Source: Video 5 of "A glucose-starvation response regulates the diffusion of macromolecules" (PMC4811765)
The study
The authors withdraw glucose from yeast cells and test what this does to the physical properties of the cell interior, using particle tracking, cell volume and stiffness measurements, and cell shape after the cell wall is digested.

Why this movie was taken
It is the glucose-starved condition of a cell-wall removal (spheroplasting) test in the fission yeast Schizosaccharomyces pombe, a naturally rod-shaped species. Companion movies show non-starved cells and starved cells given glucose again. Wild-type cells were grown in minimal medium with 2% dextrose, washed into medium without dextrose for 1 h at room temperature, then put in dextrose-free medium with 1.2 M sorbitol and wall-digesting enzymes (Trichoderma lysing enzymes and zymolyase) for 1 h at 30°C. The view is a single greyscale transmitted-light panel with no fluorescent marker. The paper does not explain the green rectangle. Frame interval, scale, and where filming falls relative to enzyme addition are not stated; no clock or scale bar is visible in the supplied frames.

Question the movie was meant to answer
What shape do glucose-starved fission yeast cells have when their cell wall is digested?

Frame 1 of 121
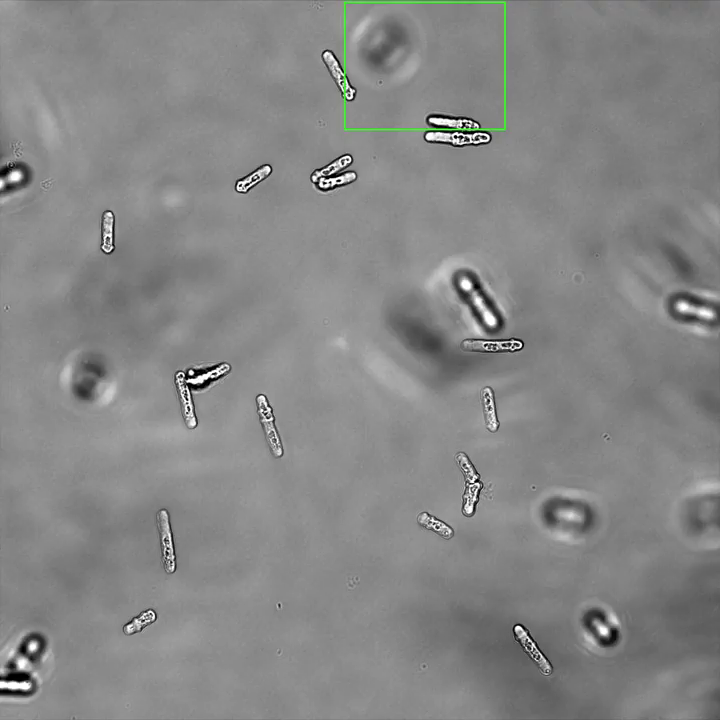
Fission yeast is normally held as a rod by its wall, a stiff shell of glucans and galactomannan that is stretched by turgor and extended mainly at the tips. If the wall is digested and the interior is fluid, membrane tension should pull the protoplast into a sphere, while 1.2 M sorbitol outside limits water entry and so helps prevent bursting. The experiment asks whether glucose-starved cytoplasm, in which energy supply is expected to fall, becomes solid-like enough to keep a rod shape without that shell.

At this point essentially all in-focus cells are still rods, and none has rounded up. Their outlines are not those of smooth, healthy cylinders, however: several have knobs or narrowed caps at their ends, and the bent pair joined end to end, probably sisters at a division site, has a scalloped surface. These irregularities could mean that the wall is already locally weakened, or that the cells have shrunk in sorbitol. Many cells contain dark-rimmed granules, probably vacuoles or lipid droplets, often gathered over part of the cell's length, with a smoother region elsewhere.

Transmitted light does not show how much wall remains, so rod shape alone cannot yet be credited to the cytoplasm.

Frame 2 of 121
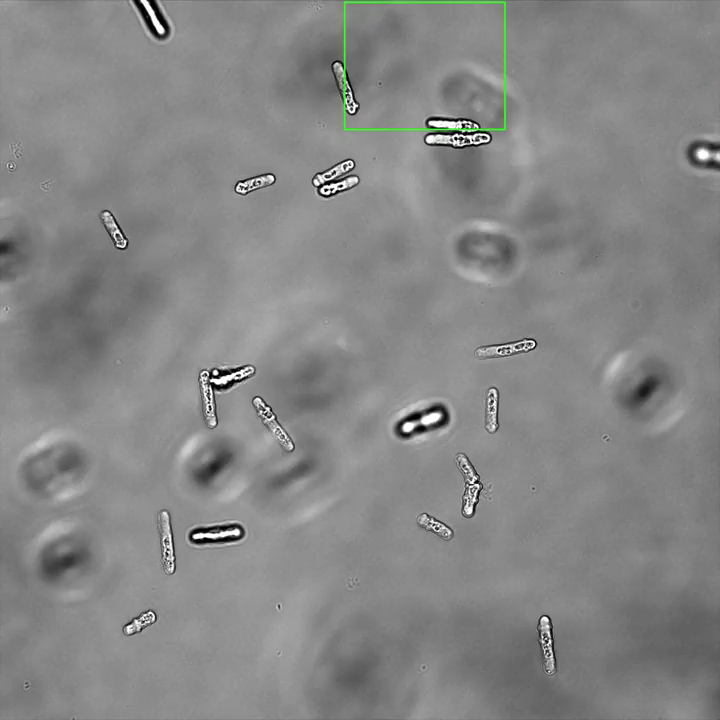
The in-focus cells have moved without changing form, as expected of stiff rods carried passively by the medium. S. pombe has no motility machinery, so drift, convection or Brownian motion is the likely cause. Several cells swing about one end that stays nearly in place, including the short rod with a knobbed end, which suggests they stick weakly to the glass there. The bent pair and some other rods hardly move, while the two cells touching at an angle drift together as a unit, so they probably adhere to each other.

Through these turns, cell length, blunt ends and surface bumps persist, and no cell rounds or bursts. The earlier note should also have considered division scars: the collar partway along one rod could be such a ridge, rather than wall weakening or shrinkage.

Rigid movement fits a solid-like interior, but an undigested wall would give the same result.

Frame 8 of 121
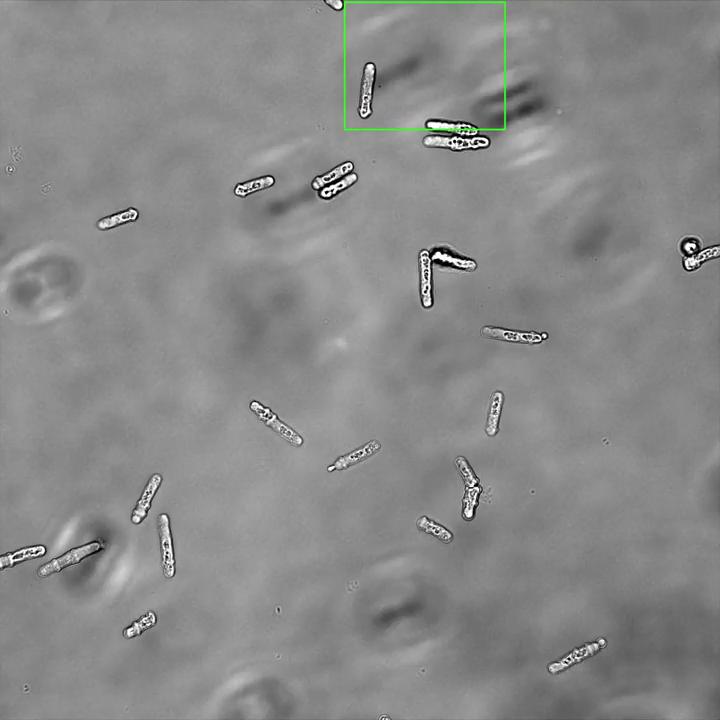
The wall now appears to be giving way at cell tips in some starved cells, letting a little of the protoplast out. The freely drifting cell near the middle of the group shows a narrow knob at one collared end by frame 6. A long rod to its upper right, whose tip was smooth at first, gains a speck there around frames 5-6 that becomes a round bead by frame 7, and the lower rod that had only a tapered cap carries a small bead from frame 4. These are probably membrane blebs pushed through enzyme-weakened wall by residual turgor, which would explain some of the earlier narrowed caps; adhering debris is less likely because the beads sit at tips and one grows in place. A smooth-looking rod that settles in on the left by frame 5 has a pale tuft at one tip, probably material leaking rather than a closed bead.

The beads round up, so membrane and fluid can flow there, yet the rods behind keep their length and width. Either stiff cytoplasm or remaining wall could hold them.

A rod that settled in carries a large refractile sphere at its end, perhaps an escaped or attached protoplast; it arrived that way, so its origin was not seen.

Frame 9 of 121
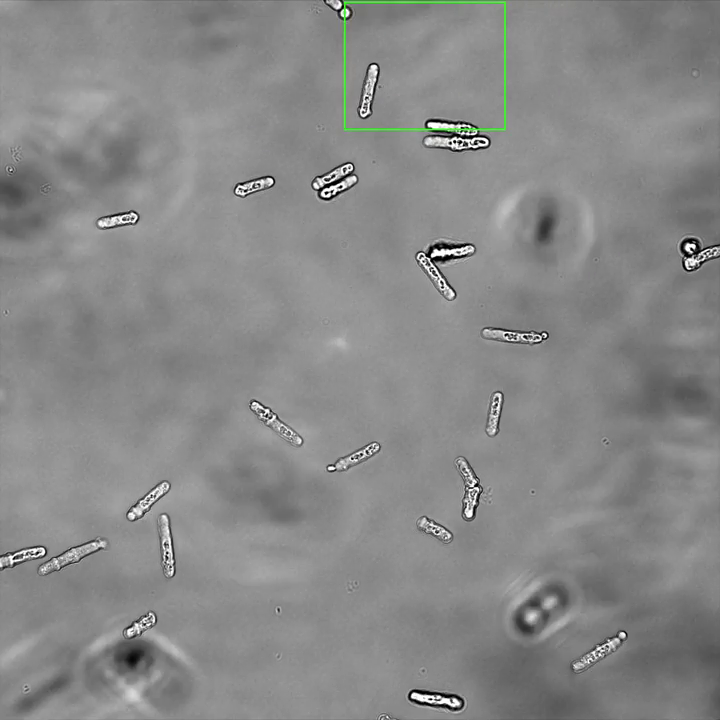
Two starved cells now yield more completely, in different ways. At the edge of the view, the rod whose end was already visible now has a dark-rimmed round body, about as wide as the cell, at that end. The rod itself has barely moved, so this is probably protoplast pushed out through a local breach between frames, although a free sphere settling against the tip is not excluded. On the left, the rod with a pale tuft at its tip has lost its smooth, refractile look and turned granular with a weaker outline. It is probably lysing, its cytosol leaking through the breach, while the outline stays a rod. A shell that keeps the shape after its contents leak shows that the remaining wall alone can hold a rod.

The existing terminal beads stay small and attached. One turns with its rod as the cell drifts, which weakens the debris explanation and fits a bleb held by a neck.

The two touching cells swing in the same direction and nearly keep their angle, supporting adhesion at their contact. None of the rods that stay in view shortens or rounds up, but the remaining wall could still account for that.

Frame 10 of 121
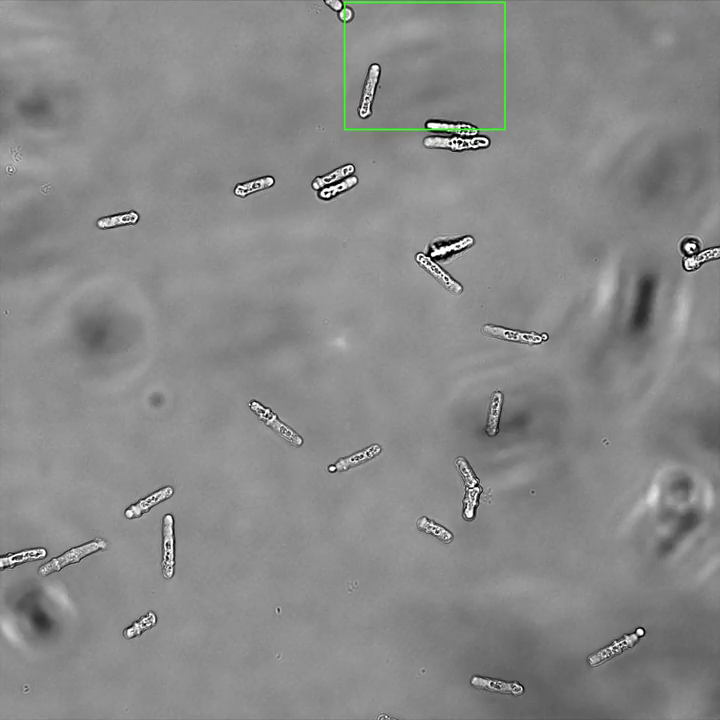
The round body at the tip of the cell on the top border is now swelling in place: within one frame it widens by roughly a third, and its thick dark rim thins. More protoplast is probably flowing out through the breach, or the body is taking up water. Growth at a fixed tip makes a chance contact unlikely. Its spherical form shows that at least some material from a starved cell can flow and round up once outside the wall.

The other starved cells again move as rigid bodies, with no clear new outflow and no rounding. The cell with a terminal bead near the lower edge of the group drifts about two widths, and its bead travels with it on the same tip, further evidence that this is a tethered bleb. The bead on the cell near the centre looks rounder, as membrane tension would produce, but a slight roll or change of focus could do the same. The leaking rod on the left stays granular and pale without losing its rod outline.

The touching pair rotates together at a nearly constant angle, consistent with adhesion. A rod, probably the dark-edged one seen nearby before, now lies in focus with a narrow knob at one end; the knob may have been there already.

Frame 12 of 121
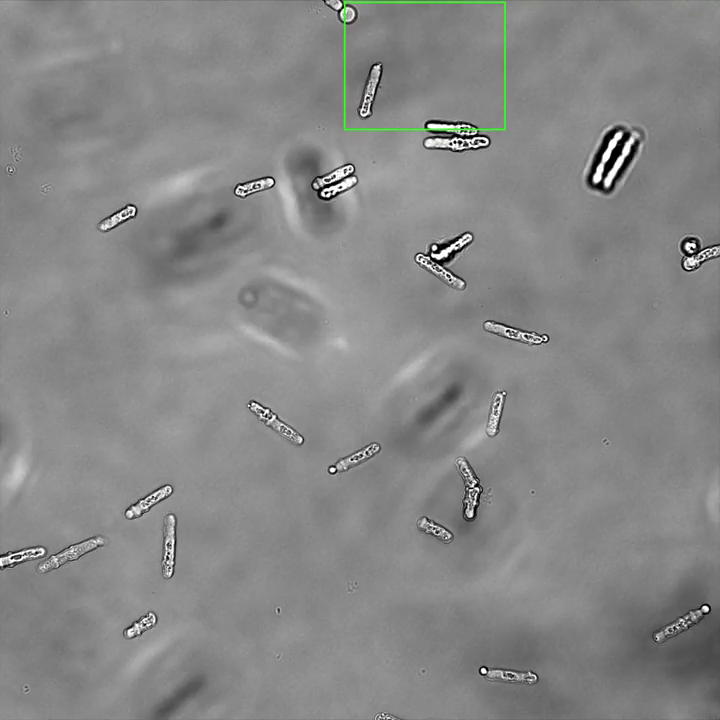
Wall failure is spreading to more starved cells, again at a tip. The lower rod with a knob at one end starts with its other end smooth, then gains a tiny bead there that enlarges by the next frame. The short rod above the bent pair also grows a small bead at its upper tip, opposite its shouldered end. These beads appear in place, which strongly supports blebs over debris. Probably the enzymes open a small breach in the polar wall and residual turgor pushes membrane through. Why tips yield first is not shown; thinner or more recently built wall at growth sites is one possibility.

Both rods keep their length and width as the beads form, so little material has left. The round body at the upper border keeps enlarging, to about one and a half times its first width, so outflow or water uptake continues there. Most older beads change little, suggesting that elsewhere outflow slows or stalls after a brief start. The leaking rod on the left is now clearly granular and faint, a probable ghost that has lost much of its cytosol but not its outline. No rod collapses into a sphere, but surviving side wall could still hold them, as it evidently holds the ghost.

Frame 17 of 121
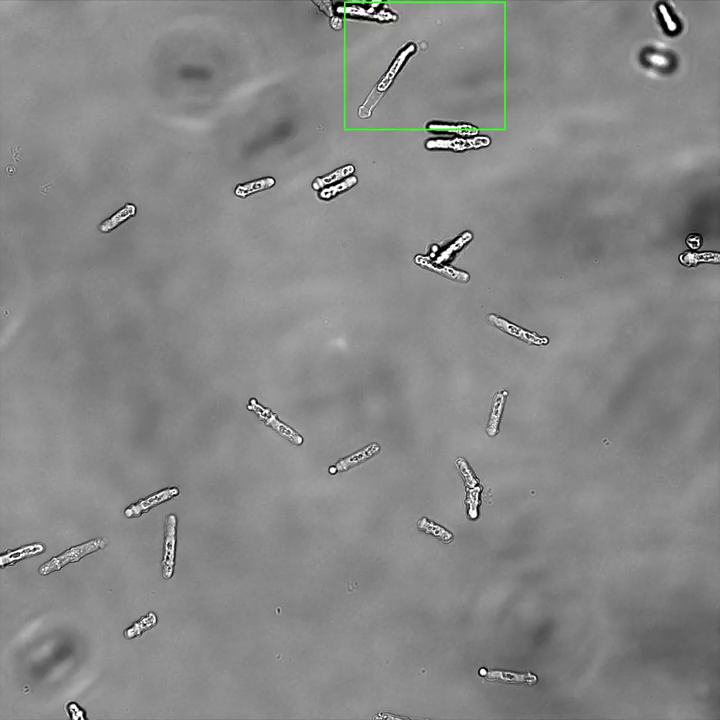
One starved protoplast is now sliding out of its wall and staying a rod, the first direct sign that the cell body itself can resist rounding. In the boxed cell, the upper tip narrows and a small pale bleb appears ahead of it at frame 13, while the rear starts to pull away from the old lower end. The cell creeps until frame 15, then advances quickly, leaving a pale, empty shell behind it. By frame 17 rather more than half of the protoplast is outside, yet it remains roughly as long as the original cell and has not ballooned at the opening, as fluid cytoplasm under membrane tension should.

The enzymes have probably opened the polar wall. Residual pressure or wall recoil could drive the exit; the movie does not distinguish them. Thin residual wall on the exposed half also remains possible.

The cell on the top border behaves differently. Its extruded sphere grows until frame 13, then abruptly turns granular and pale at frame 14 and shrinks, and the rod behind it becomes granular too. The membrane has probably ruptured and the cell lysed. Starved cells therefore do not all respond alike.

The rod with the large refractile sphere turns more nearly into focus, which probably explains why its sphere looks smaller. Most other cells stay rods, still apparently encased.

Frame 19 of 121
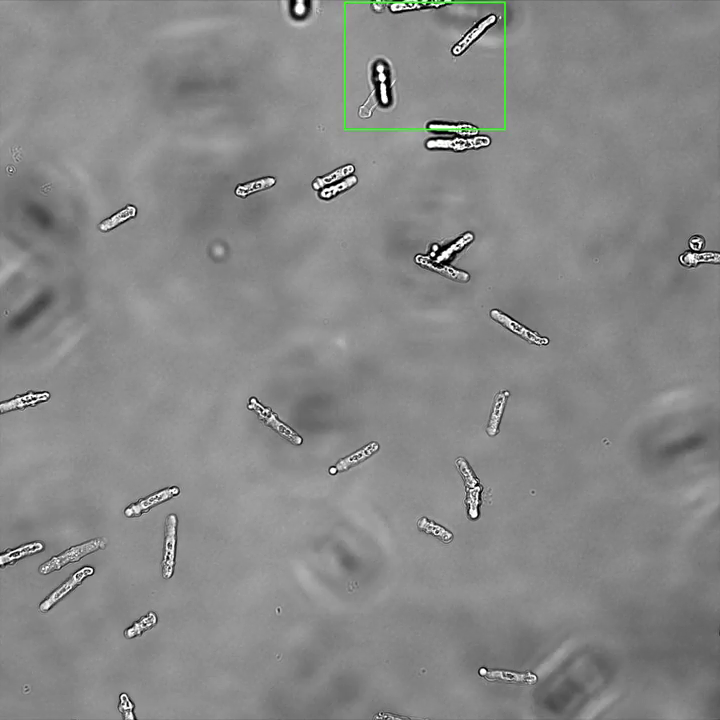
The starved protoplast has now left its wall completely and is still a rod, the strongest evidence so far that glucose-starved cytoplasm can hold the cell's shape. The boxed cell first clears the mouth of its shell, turning slightly off the shell's axis. It then drifts away at about the same length and width, with a speck still near its leading tip. The thick-edged rod now over the shell is probably a different, out-of-focus cell drifting past.

The empty wall stays in place as an open tube about as long as the protoplast. The enzymes therefore seem to have opened one end rather than dissolved the whole wall. Shedding a full-length shell makes support from residual wall less likely, though a thin layer could be invisible here. Slow rounding also remains possible.

The lysed cell at the top border leaves view after frame 18, its granular sphere still at its tip. The ghost on the left keeps its rod outline, while most other cells remain encased and unchanged.

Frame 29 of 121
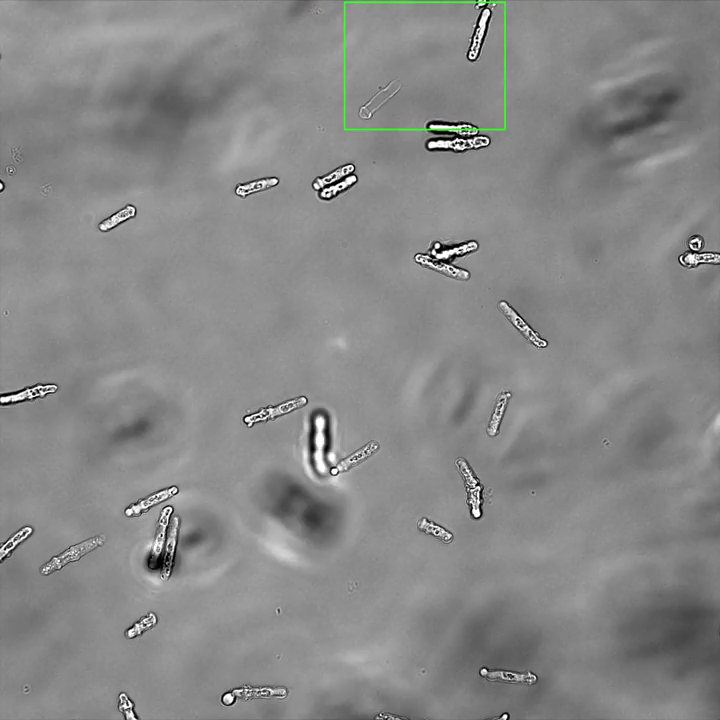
The starved cells keep their rod shape through this stretch, and terminal outflow appears nearly stalled. A rod of about the freed protoplast's length and width, most likely the same cell, turns steeper, then lodges near the top border and holds its form. It has the same smooth leading end and granule-rich rear, which supports the match, although other rods pass close by just after the release. If it is that protoplast, shape retention outlasts the exit, which weakens the slow-rounding alternative.

The empty wall stays attached to the glass as a thin, open-ended tube, now uncovered, confirming that the thick-edged rod was a passer-by. It pivots a little about its closed end and its outline is already fainter, so the side wall is probably being thinned, but slowly. It is stiff enough to stand without turgor, so the still-encased cells cannot yet be credited to stiff cytoplasm.

The long rod near the centre swings rigidly about its beaded end, and that bead broadens into a lobe continuous with the rod; a little more cytoplasm may have entered it, or the cell may have rolled. Another rod drifts in to lie beside a stationary rod, neither deforming. The other older beads barely change. A rod with a large terminal sphere arrives already formed, so its origin was not seen.

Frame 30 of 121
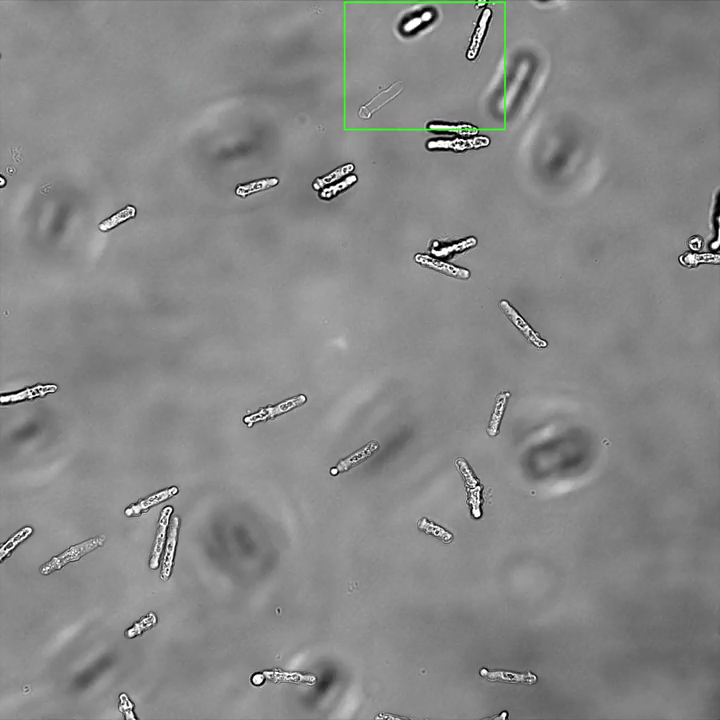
The starved cells hold their form with no new wall breach or outflow, so this interval mainly tests what is already there. The rod with the large terminal sphere drifts about half a cell length and turns slightly, and the sphere travels with it on the same tip at about the same size. That favours tethered protoplast, pushed out through a polar breach before the cell arrived, over a chance contact. The rod keeps its length, as expected if outflow has stalled, but its remaining wall could equally be holding it.

The probable freed protoplast, lodged near the top border, stays a straight rod. The empty wall shifts slightly at its open end while its other end stays put, consistent with a tube stuck to the glass at its closed end. The short, thick-edged cell now beside them has drifted in out of focus, probably tilted, so its stubby look should not be read as rounding.

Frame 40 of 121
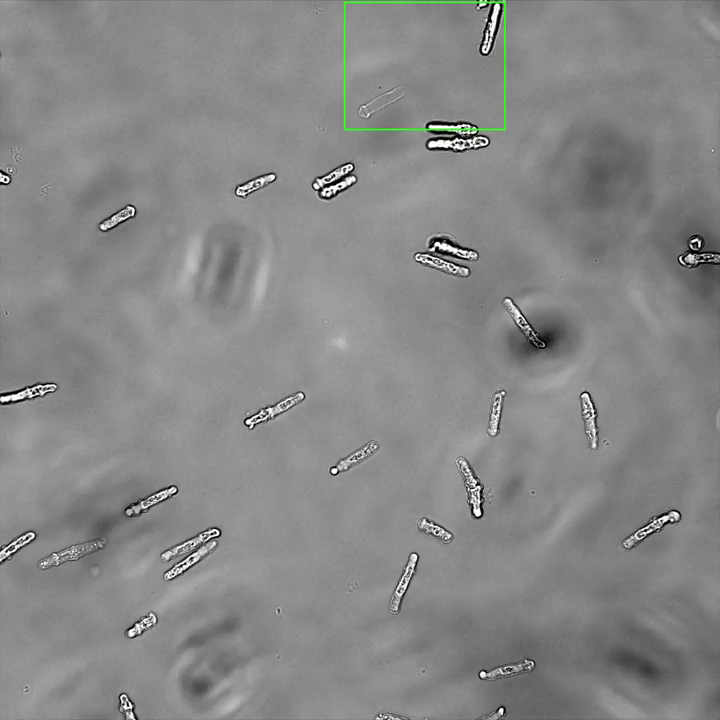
The starved cells stay stiff rods, with no clear new protoplast release and no rounding. The probable freed protoplast, still lodged near the top border, turns steeper and shifts partly out of view by the end. Its visible part remains a straight cylinder, so if it is the released cell, its interior continues to resist membrane tension without a wall. The empty tube also persists, showing that the side wall is still not fully dissolved.

Other cells reorient without deforming. The two side-by-side rods swing together about their lower region while staying nearly parallel, consistent with adhesion to each other or the glass. In the pair touching at an angle, the upper rod gradually turns until it lies almost parallel to its neighbour, so that contact can pivot. Its bright terminal bead gives way to a dark, rounded shape; a roll out of focus or further outflow could explain this. Newly arrived rods keep their form too, though remaining wall may support them.

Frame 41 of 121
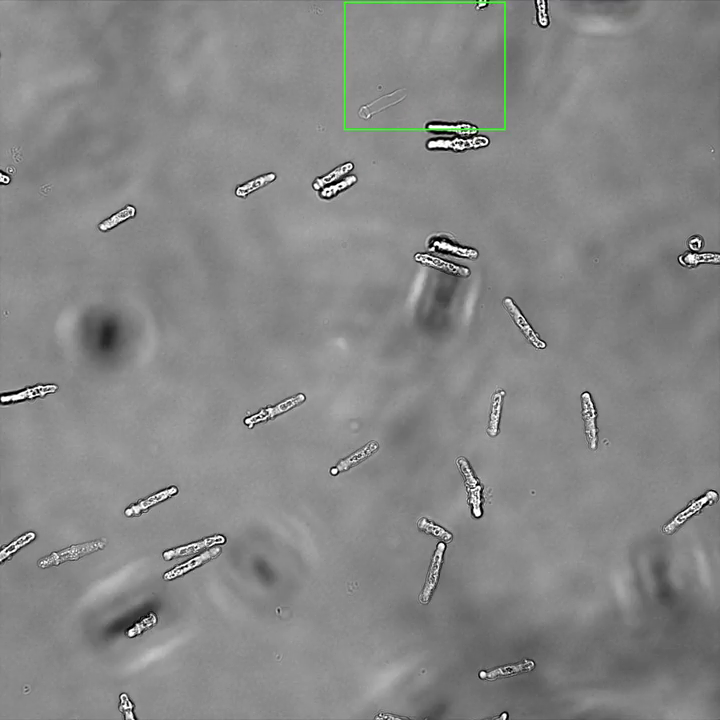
The probable freed protoplast has come loose from its resting place and is drifting out of view, still showing no sign of rounding. A rod end of matching width, most likely the same cell, now protrudes from the top border about one cell length farther along, with a blunt, narrow tip. The protoplast was therefore only weakly held. With most of it out of view, the test of wall-free shape is nearly over for this cell. Its empty wall stays behind as a tube, still anchored by its closed end.

The remaining cells move as stiff bodies without new outflow. The rod with a rounded end near the right edge drifts and steepens while keeping its terminal swelling. Another slides until its tip meets the short rod, and neither indents at the contact. The dark rounded shape on the central pair's upper rod persists without growing, so continuing outflow looks unlikely, though a tilt remains possible. Residual wall could still stiffen these cells.

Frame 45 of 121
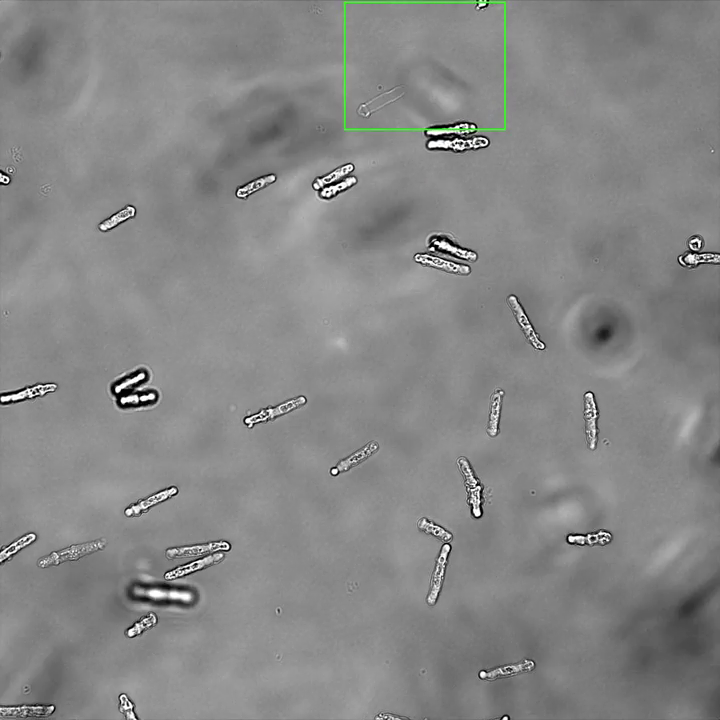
The starved cells hold their rod shape with no new breach or release, while the wall-free test case is lost: the probable freed protoplast leaves across the top border right after the last note, still unrounded when last visible. Its empty wall remains an open tube, fainter than just after the release but intact, so digestion is thinning the side wall without yet removing it, and the encased rods may still owe some of their shape to it.

On the central pair, the dark rounded shape at the end of the upper rod keeps about the same extent as that rod turns slightly. Continuing protoplast outflow there is therefore unlikely, and an end tilted out of focus is the simplest reading. The rod touching the short cell swings its free end while its tip stays close to that neighbour, so it behaves as a stiff body, probably weakly stuck near that end.

A short, lobed rod settles in with a swollen end already formed, and two short rods drift in joined in a V, perhaps adherent or recently separated sisters. None is spherical, but their history and remaining wall are unknown.

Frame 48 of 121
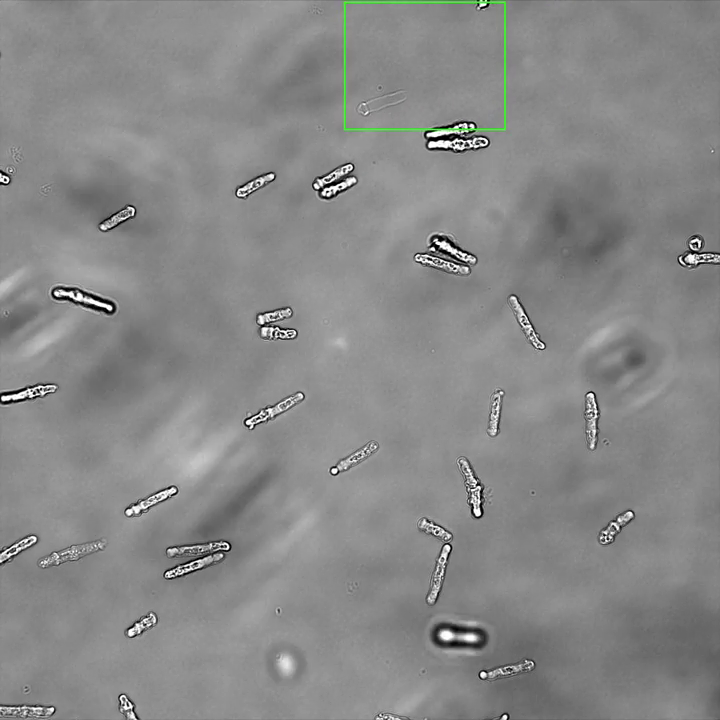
The starved cells continue to resist rounding, with no clear new wall breach or protoplast release. The V-shaped pair settles into focus and then slows, tumbling as a unit with the same two ends together and only a modest change in angle. Two similarly short cells hinged at one end fit sisters still held at their division site, since fission yeast often separates this way, though simple adhesion is possible. The lower sister has a step in width along its side, probably a division scar or the rim of partly opened wall.

The short, lobed rod turns more than a quarter turn without its swollen end spreading or shrinking, so that shape is stable over this stretch. The empty wall pivots slightly about its closed end, remaining a tethered tube. Side wall therefore still persists and may support the encased cells.

